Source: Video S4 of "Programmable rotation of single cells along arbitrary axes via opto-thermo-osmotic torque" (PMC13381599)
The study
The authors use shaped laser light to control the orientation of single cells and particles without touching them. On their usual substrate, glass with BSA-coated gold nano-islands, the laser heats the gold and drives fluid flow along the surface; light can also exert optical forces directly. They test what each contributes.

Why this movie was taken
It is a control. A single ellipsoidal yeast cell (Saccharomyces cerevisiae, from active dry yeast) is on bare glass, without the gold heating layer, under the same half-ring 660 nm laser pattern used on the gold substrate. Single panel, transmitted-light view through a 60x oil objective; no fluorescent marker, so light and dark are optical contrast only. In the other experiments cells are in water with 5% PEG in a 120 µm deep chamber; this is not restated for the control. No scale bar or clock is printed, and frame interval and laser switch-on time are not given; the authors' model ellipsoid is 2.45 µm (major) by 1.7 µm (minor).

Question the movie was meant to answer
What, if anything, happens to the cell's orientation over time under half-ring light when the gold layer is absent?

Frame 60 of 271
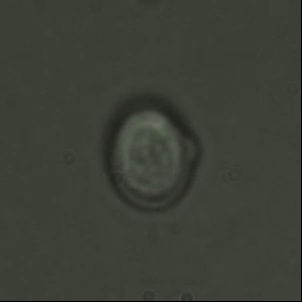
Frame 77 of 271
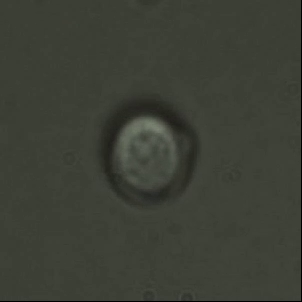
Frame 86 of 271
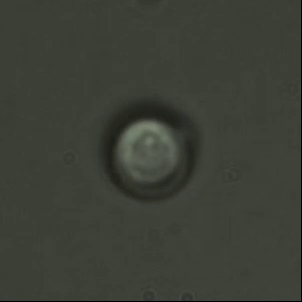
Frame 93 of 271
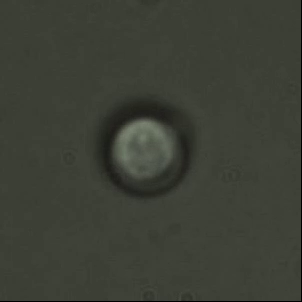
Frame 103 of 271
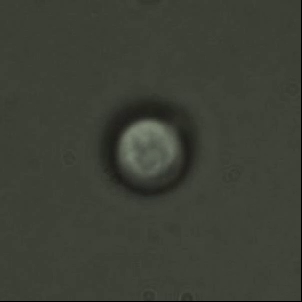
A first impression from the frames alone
The control cell is not inert: it stands on end and stays there without the gold layer. Seen: the oval outline shortens along its long axis without narrowing, becomes nearly circular by about frame 86, and never returns to the flat view in the remaining 180 or so frames. Established: a walled, non-motile yeast cannot turn itself, elongated dielectric bodies often align with a beam axis, and an ellipsoid resting under gravity should favour lying flat. Inference: direct optical torque under this pattern is probably enough to set out-of-plane orientation. It would then act on the gold substrate too, as a background that flow-driven turning must overcome or use. Laser timing is not visible and only one cell is shown, so the cause is not proven.

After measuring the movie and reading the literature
Light alone stands the yeast cell upright
In one filmed yeast cell under shaped laser light on plain glass, the cell tips onto its end and stays there with no gold layer, as the authors themselves filmed, pictured and reported; that the light is the cause was not tested with the laser off.

The film holds one cell and one event, and has no laser-off period. It can show what the cell did, not that light was the cause.

What it did is clear. A yeast cell has a stiff wall and no motility, so when an oval outline becomes a disc something outside has turned it. The outline goes from about 126 by 97 px to about 107 by 104 px; the main collapse, frames 68-95, shortens the long axis with little change in the short one. In the last 176 frames it is near-round in 174. Specks on the glass remain sharp and still to about 0.1 px, so neither focus nor stage moved. Round is reached at about frame 93, not 86. The early drop in axis ratio near frame 25 coincides with compression blocks clearing, and I do not count it.

Upright, the cell does not spin: its texture wanders within about -11 to +16 degrees. It jitters by 1.2-1.4 px; the displacement grows far slower than free diffusion but keeps creeping. That fits a soft optical hold, but also a flexible attachment at one end. On gold, one yeast in S2 leaves the near-round view in 17 of 17 episodes, none longer than 8 movie frames, against 168 consecutive frames here; frame rates may differ.

The best explanation is direct optical torque, about 85% likely. The authors' model gives light alone a resting angle close to upright, with flow torque pushing beyond it, and elongated bodies are known to align with a beam axis. Switching the light off would separate an optical hold from sticking; that is not shown.

None of this is new. The paper states that the yeast on bare glass reorients 'from a horizontal configuration to an upright state but remains stationary thereafter', and Figure S8 prints this cell at half-second steps, round from 2.5 s. The further inference, that optical torque also acts on gold where flow must overcome or use it, is the paper's own cooperative-torque model.

One detail is uncommented in what I read. Before most of the tipping, the long axis turns by about 35 degrees in the image plane, measured with the side bump removed and again from the bright interior, and a bump comes into side view, suggesting a roll. In one asymmetric cell with unknown laser timing this is a small refinement. The finding is real, ordinary and already in the source paper.

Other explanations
1. Refocus or drift: under 1%; specks unchanged.
2. Chance tipping under PEG confinement with no role for light: about 4%. 175 frames without a lapse, and the authors say cells relax to lying flat, speak against it; no laser-off film.
3. Tipped by light, then kept up by sticking at one end: about 8%. Jitter and azimuth wander are against rigid adhesion; creeping but confined MSD fits either a soft trap or a flexible tether. Switch-off is the deciding test and is not shown.
4. Residual heating, flow or absorption without gold: about 2%; flow was not measured.
5. The side bump (bud or scar) biasing the route: a modifier, untested.

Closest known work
Nearest: PMC13381599 (source, opened): same cell, observation and explanation; only the uncommented route before tipping is left over. PMC5318951 (opened): rod-shaped samples in a single Gaussian focus align their longest dimension with the optical axis; differs in beam and sample. PMC6911073 (opened): E. coli in one stationary beam orients along the optical axis; differs in organism and infrared trap. PMC8126562 (opened): structured light traps set 3D orientation of complex-shaped specimens; a controlled hold, not a half-ring. PMC5712812 (opened): S. cerevisiae in optical traps; the passages found do not treat orientation. PMC13357792 (opened): shape and angle dependent optical torque with stable angles; synthetic particles.

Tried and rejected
Laser-on signature: background red and blue fall 1-2 grey levels over the first 30 frames as compression blocks clear; not usable. A roughly 10 px jump at frames 26-28 is matched by an excursion at frames 5-12. Rim-dipole phase: noisy and confounded by a fixed speck; replaced by interior texture. Automated bump-angle tracking: unreliable. My earlier '9 passages of 4-6 frames' in S2 used a median filter and one half-ring window; the unfiltered count over both is 17 episodes of 2-8 frames. My earlier statement that position MSD levels off is narrowed: it still creeps up.

